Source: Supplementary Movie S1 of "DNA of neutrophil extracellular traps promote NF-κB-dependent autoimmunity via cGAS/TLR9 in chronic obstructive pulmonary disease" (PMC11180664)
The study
The authors isolate neutrophils from the peripheral blood of healthy people and COPD patients, expose them to cigarette smoke extract (CSE), and measure NET formation. NETs are web-like structures of a neutrophil's own DNA carrying proteins such as myeloperoxidase and histone. Other parts of the study test the effects of NETs on airway cells, dendritic cells and mice.

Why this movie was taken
It is cited with the basic description of neutrophils under CSE. It is a single field with green and red fluorescence (yellow where they overlap) over a grey transmitted-light image. The available text does not say what the green and red report, whether the donor was healthy or a COPD patient, or the dose; CSE treatment is likely from where the movie is cited, but not confirmed. No clock or scale bar is visible in the two frames supplied; frame interval and scale are not given. 91 frames.

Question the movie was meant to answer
What happens over time to the shape and fluorescence of individual neutrophils, and does any labelled material appear outside the cells, when and where?

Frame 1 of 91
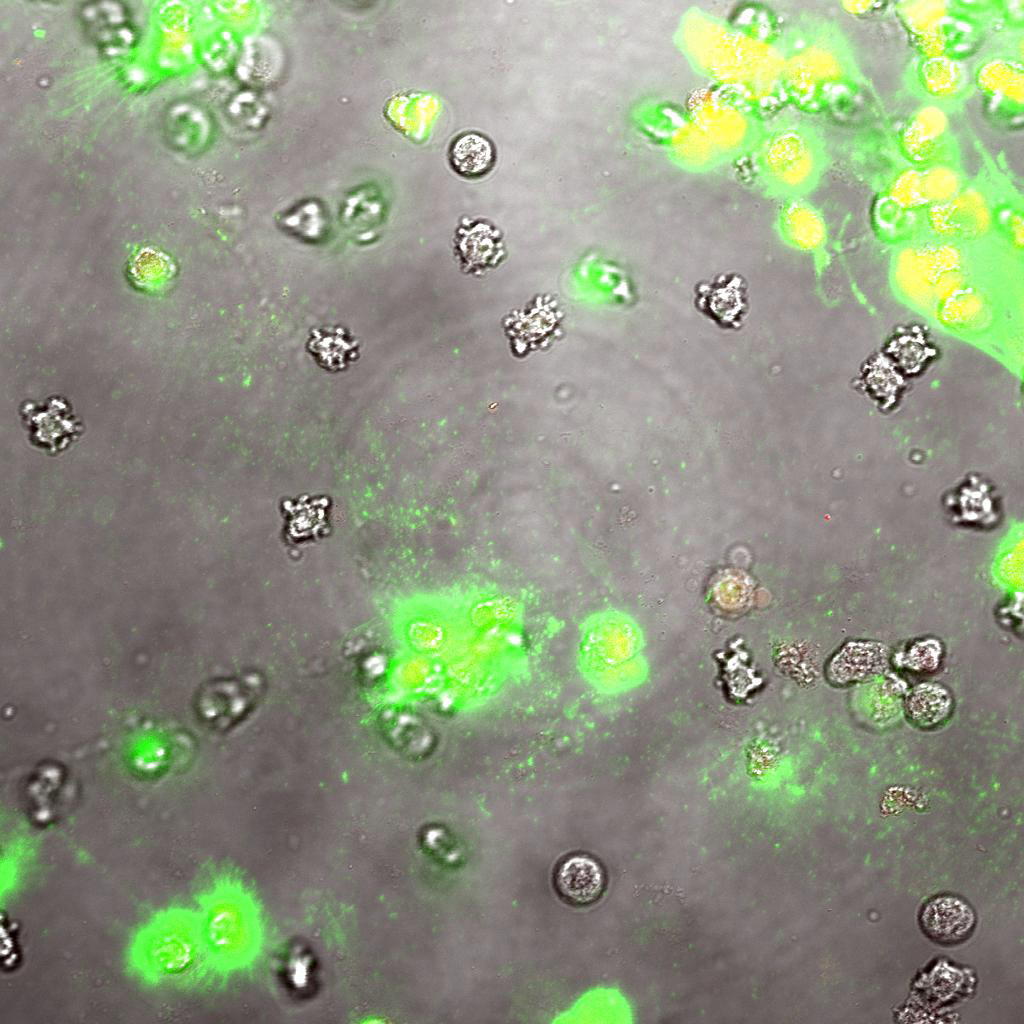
These are neutrophils isolated from human blood, short-lived cells packed with antimicrobial granules and a lobed, condensed nucleus. In NET formation, as known from other work, chromatin decondenses, mixes with granule proteins such as myeloperoxidase, and escapes as the membranes fail. The experiment asks whether these cells, probably exposed to cigarette smoke extract, take this route and in what order shape change and release occur.

The population is already far from uniform. Some neutrophils remain round, granular and nearly unlabelled. The sharpest layer here is the speckled substrate beneath many blurred cells, so missing label is only weak evidence that these are intact. Many others, also mostly unlabelled, carry knobby protrusions, which suggests a stressed cortex; blebbing from activation or early apoptosis could both look like this. A third group has probably lost its boundary: one label spreads well beyond the cell bodies as frayed halos around a neighbouring pair and a small cluster, while the second overlaps it mainly over the bodies. In the largest aggregate, sheets and thin strands extend between and away from cells, and fine labelled specks lie on the substrate around some groups.

This fits NETs released before filming began, but the labels are unidentified, so leaked contents or debris remain possible, and saturated signal may exaggerate the halos. The bounded, weakly labelled cells are the ones to watch for new release.

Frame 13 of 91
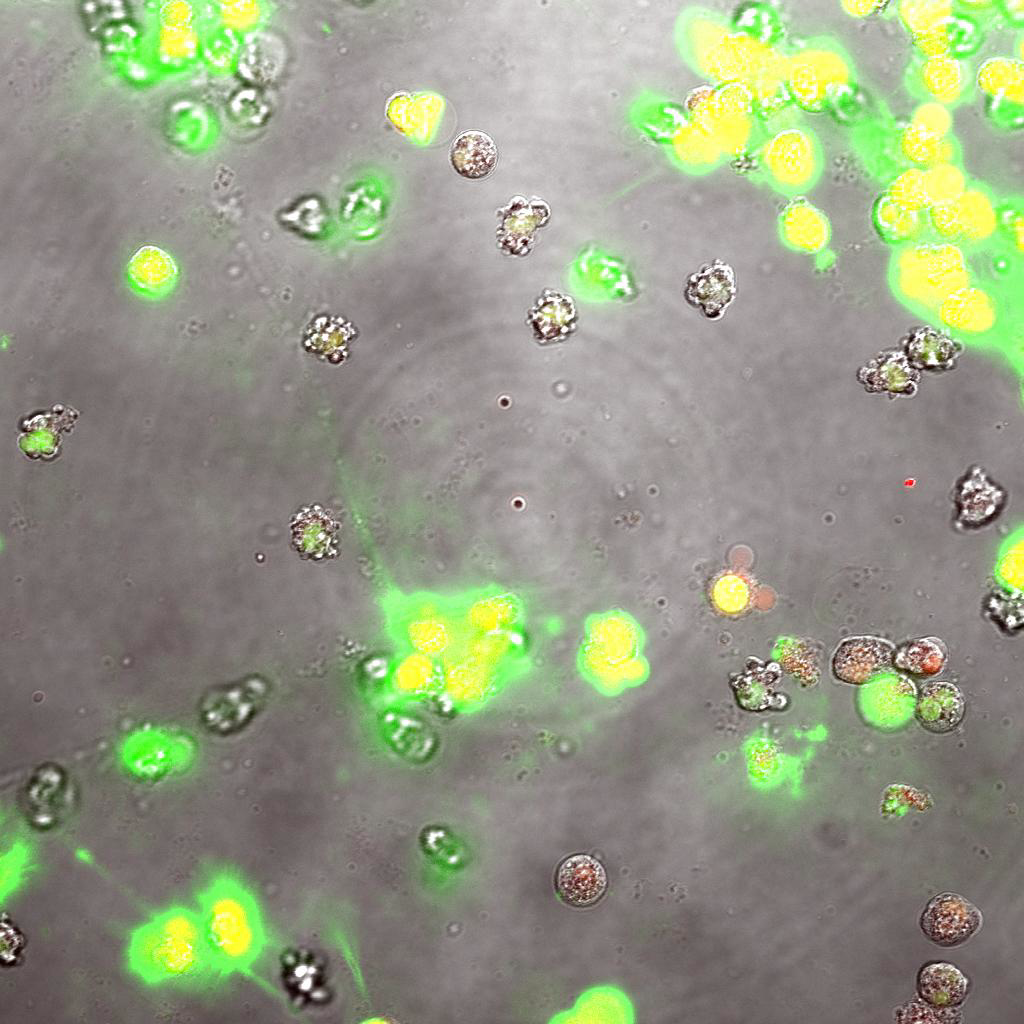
The bounded neutrophils seem to take on label internally, but much of this is probably revealed rather than new: the focal plane rises off the speckled substrate into the cell bodies, and a non-living fragment near the right-hand group brightens in both labels at the same time. None clearly spills label. In the knobby cells it shows as a faint patch, strongest in one smooth lobe of the cell at the field's left edge. The round cells show mostly the second label in a granular pattern, perhaps granule contents.

Shape changes are safer. The protrusions of the knobby cells keep rearranging, so the cortex is probably still active, and the lower of two neighbours near the lower right corner withdraws its knobs and becomes round.

Other cells brighten further. A cell bearing smooth blisters shows both labels in a compact, bright body while its blisters carry only the second. In the nearby group a rounded cell fills with the first label from one side, its signal about doubling, leaving one granular sector. Both suggest lost membrane integrity rather than trap ejection.

In halo-bearing cells the second label intensifies mainly over the bodies. Strands now show beside the central cluster and the frayed pair, but the frayed edges and substrate specks blur as they appear, so these strands may already have been present above them.

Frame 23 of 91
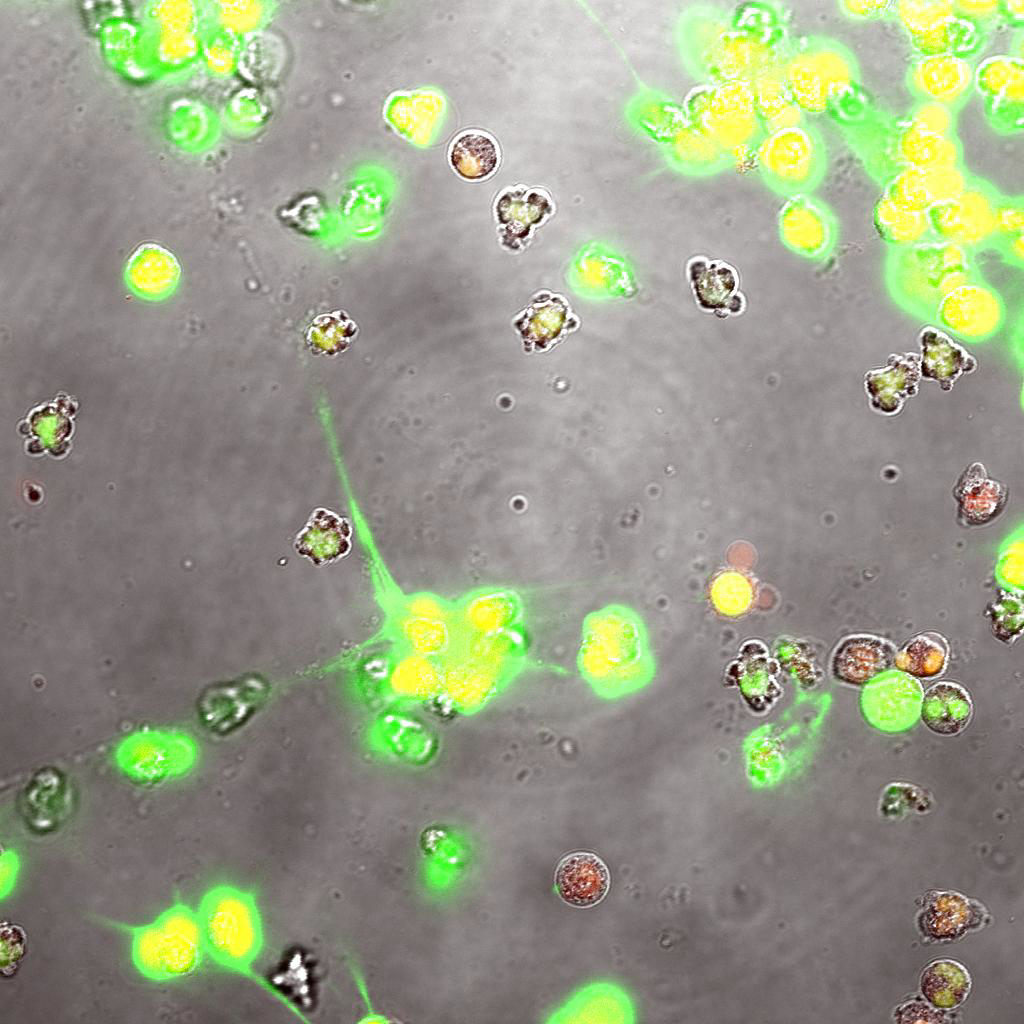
The still-bounded neutrophils continue to change shape, and their internal label looks more organised. In the knobby cells many small protrusions give way to fewer, blunter lobes around a labelled centre, so the cortex is probably still contractile. One round cell near the lower right corner protrudes too. Beside the evenly filled cell, which brightens further, a round neighbour resolves two discrete lobes of the first label. These resemble a segmented nucleus and favour, without proving, a DNA dye. Two other round cells gather the second label into compact patches, perhaps a condensed nucleus now lying at the focal level.

Outside the cells, the central cluster's long strand sharpens, its base before its far part, and another appears toward an unlabelled neighbour. Near the right-hand group, extracellular clumps become a looped mesh. This fits chromatin stretched between anchors, but a fibre that slopes upward would also come into view from its base as focus rises, cell outlines sharpen together, and another strand fades, so the network need not have grown. In the lower centre, a diffuse glow beside one cell tightens into a defined mass; since the glow was already there, this looks more like a raised body coming into focus than new release.

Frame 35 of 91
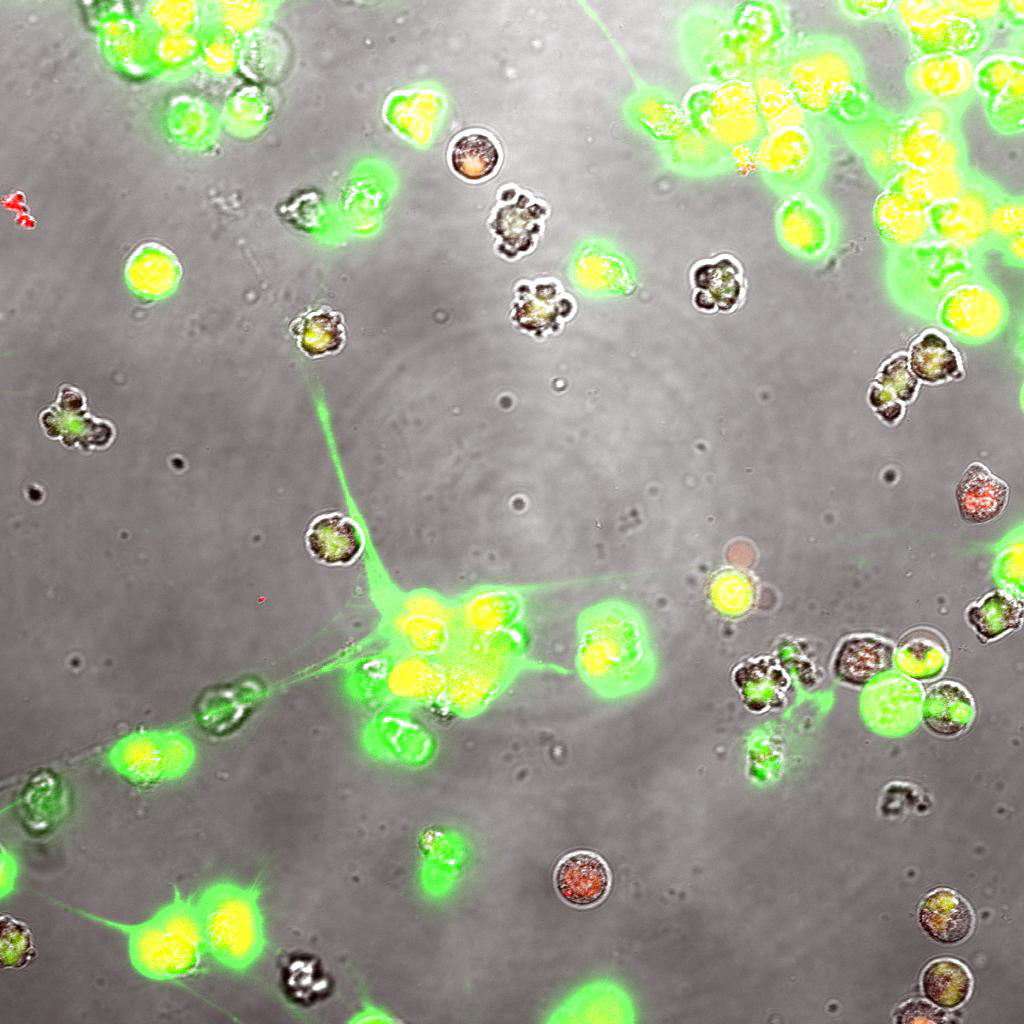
The clearest change is in one round neutrophil of the right-hand group, which appears to be dying without ejecting a trap. Its compact patch of the second label gradually gains the first, becoming smooth, doubly labelled lobes by mid-interval, while a clear blister swells on the opposite side. This fits dye entering a condensed, still-contained nucleus as the membrane weakens. Its evenly filled neighbour also keeps its outline.

Several knobby cells retain mobile cortices: the left-edge cell moves inward and extends blunt lobes, while the one beside the long strand rounds up. The cell near the lower right corner, which had begun to protrude, becomes round again, so protrusion is not a one-way step toward lysis there.

Strands now appear to link the central cluster with the right-edge cell, and the frayed pair with a left-edge neighbour, but another below the pair fades. Focus change or drifting fibres could explain this. The lower-centre bright mass stays compact, giving no support for progressive release.

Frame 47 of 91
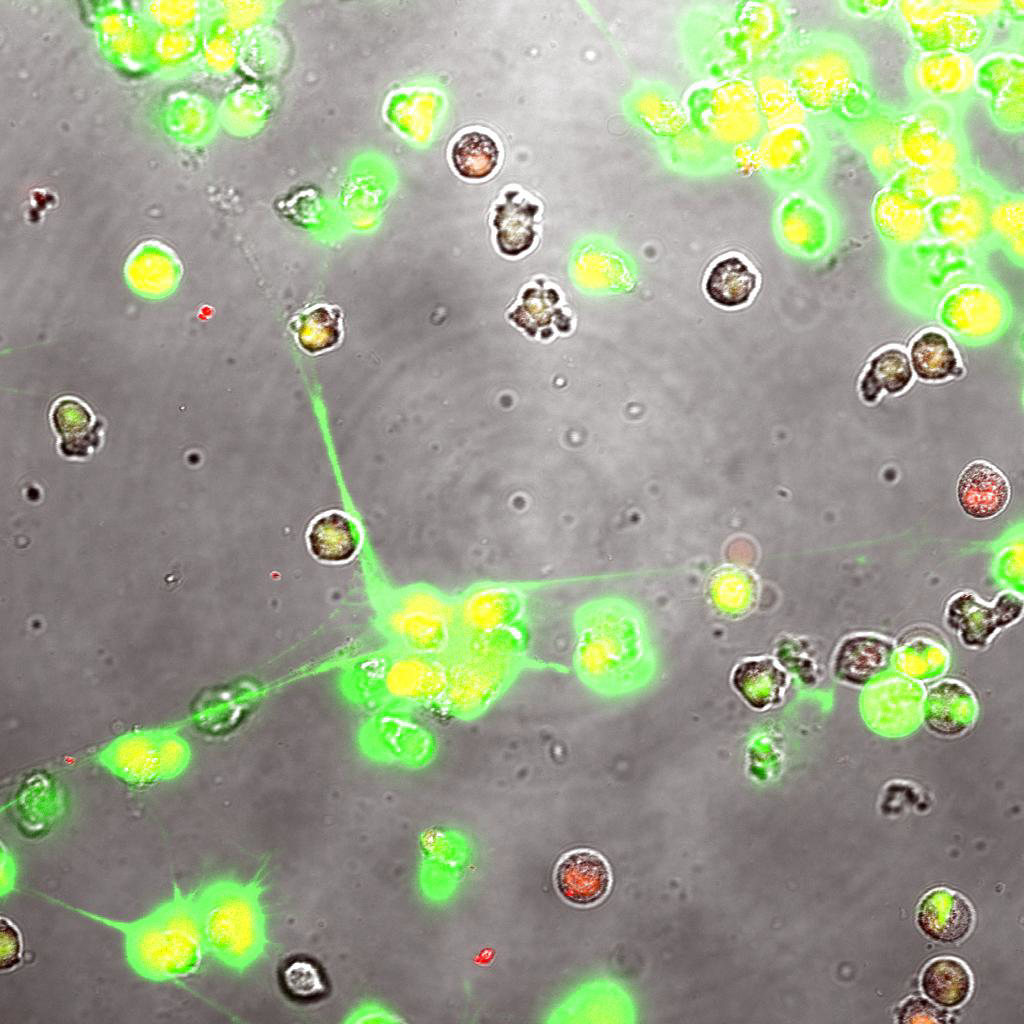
Several still-bounded neutrophils now withdraw their knobby protrusions. The isolated cell near the largest aggregate changes first, going from lobed to nearly round by mid-interval, while the one beside the long strand and one in the right-hand group smooth more gradually. Debris next to the latter keeps its ragged outline, so the smoothing is not just blur. Blebs could retract through actin-myosin recovery, or disappear before lysis; in NETosis studies chromatin expands to fill the cell as it rounds, before the membrane ruptures (PMC6138659). Here the isolated cell's internal label weakens instead. Rising focus probably accounts for the fading, but filled cells elsewhere stay bright, so flooding should have been visible. Smoothing is not universal: two upper-central cells stay knobby, and the cell by the right-edge halo stretches into two lobes.

One round cell near the lower right corner goes further, as the first label gradually intensifies into a compact mass inside an intact outline. This resembles the earlier contained nuclear staining, probably dye entry, and is not ejection.

Strands from the central cluster look more continuous, but the right-hand mesh fades, so focus remains a likely cause. Halos barely spread, and drifting particles carrying the second label have no visible source cell.

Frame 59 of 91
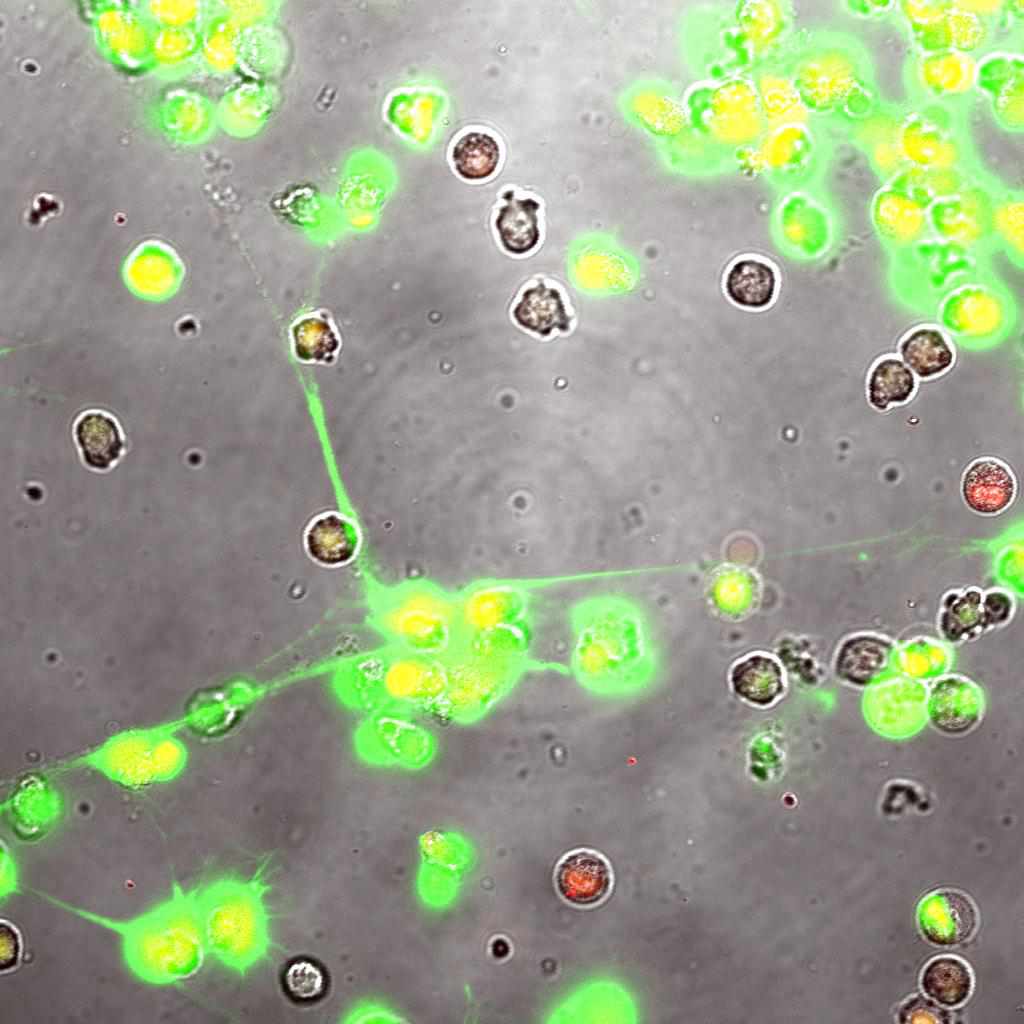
The clearest progression is in the round neutrophil near the lower right corner that had begun filling with the first label. Its compact mass enlarges and its core strengthens in the second label too, while the rest of the cell turns paler and less granular. The outline stays closed, so this follows the same contained route as the earlier doubly labelled cell: probably dye entering a condensed nucleus as the membrane fails, without a visible trap.

Bleb withdrawal spreads to more cells. The left-edge neutrophil moves inward and becomes oval, and the touching pair beside the largest aggregate shortens its protrusions stepwise. One upper-central cell also smooths, while its neighbour keeps blebs mainly at one end, as a polarised cortex might. These rounding cells do not flood with label, which favours cortical recovery over imminent lysis, though a slow step toward death remains possible. The cell by the right-edge halo stays knobby.

The long strand proves not to end at the cell near its far end: two thin branches begin to resolve beyond it, one toward the upper-left pair. A faint refractile line already marked the other branch's path, so these probably come into focus rather than grow. Established halos barely extend. The second label weakens over the frayed pair, through loss, bleaching or focus, and no bounded cell visibly releases a new strand.

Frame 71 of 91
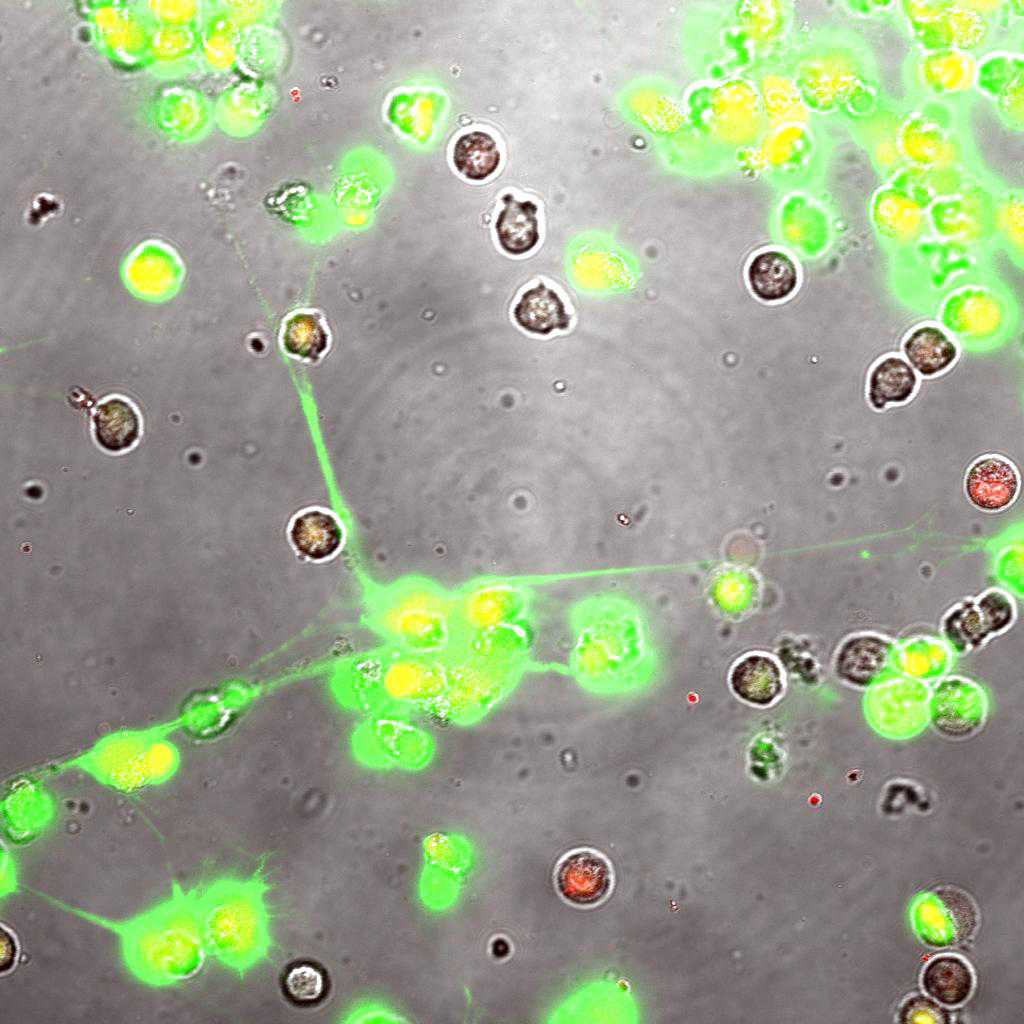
Most of the still-bounded neutrophils continue to recover or remodel their surface rather than release label. The holdout beside the right-edge halo now loses many of its small blebs and becomes a smoother two-lobed body late in the interval. The isolated cell of the right-hand group becomes almost round, while its small internal patch stays about as bright as before, so smoothing again occurs without filling.

The doubly labelled cell near the lower right corner goes further: its bright rim fades and its labelled mass brightens and bulges to one side of the pale body. This suggests failing membrane integrity around a nucleus that is still compact, not a spreading trap. A neighbour cut by the field's lower edge, until now marked mainly by the second label, more than doubles its first label in the same contained way.

The round neutrophil beside the long strand gradually shifts away from it and keeps its outline, so it probably only touched the strand and did not produce it. The strand also moves slightly the same way along much of its length, as does the cell seated where it forks, as expected of a flexible tether, though flow could do the same. Beyond that cell the thin branches grow clearer without widening. Material appearing beside the left-edge cell drifted in from outside. Established halos barely change.

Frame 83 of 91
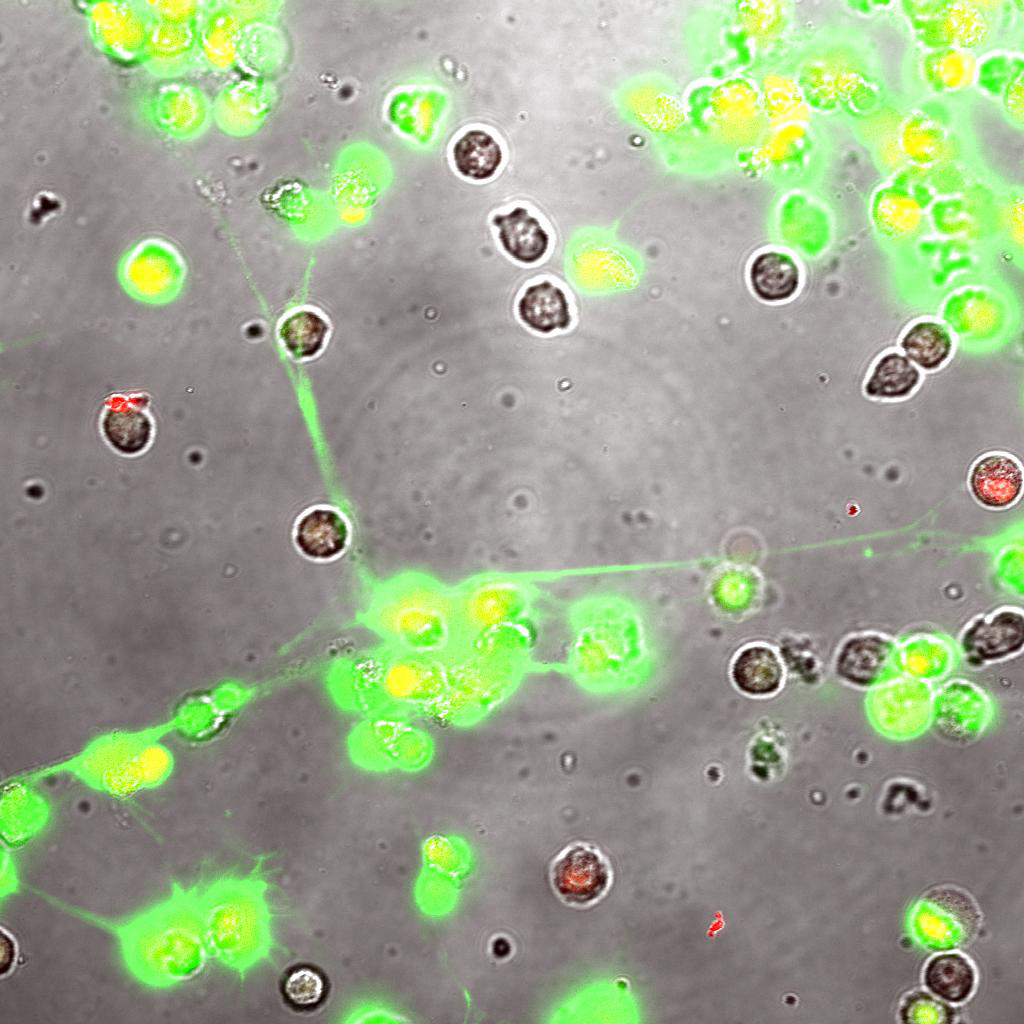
The bounded neutrophils continue to separate into two fates, and none visibly ejects a trap. The two-lobed cell beside the right-edge halo pulls its lobes together, becoming a compact oval around mid-interval without gaining obvious label, which suggests a cortex that can still contract. The upper-central pair also shortens its larger protrusions, though small knobs remain.

Near the lower right corner, the cell cut by the field's lower edge keeps brightening in the first label over its second-labelled centre. It appears to follow its neighbour's contained route, probably dye entering a condensed nucleus through a failing membrane. The earlier doubly labelled cell turns, but its mass stays compact to one side. The round cell wedged between these two gains no label, so membrane failure does not simply spread by contact.

The material that drifted onto the left-edge neutrophil stays attached as the cell moves and carries strong second label through most of the interval. Since it came from outside, this is adhesion or perhaps attempted uptake, not release.

The haloed cell beside the upper-central pair already had a short spike, which now shows a faint thread toward the largest aggregate. The far branches of the forked strand also sharpen, while the strand's base and another left of the central cluster fade. Sharpening farther out and fading nearer in fit focus rising along sloping fibres.

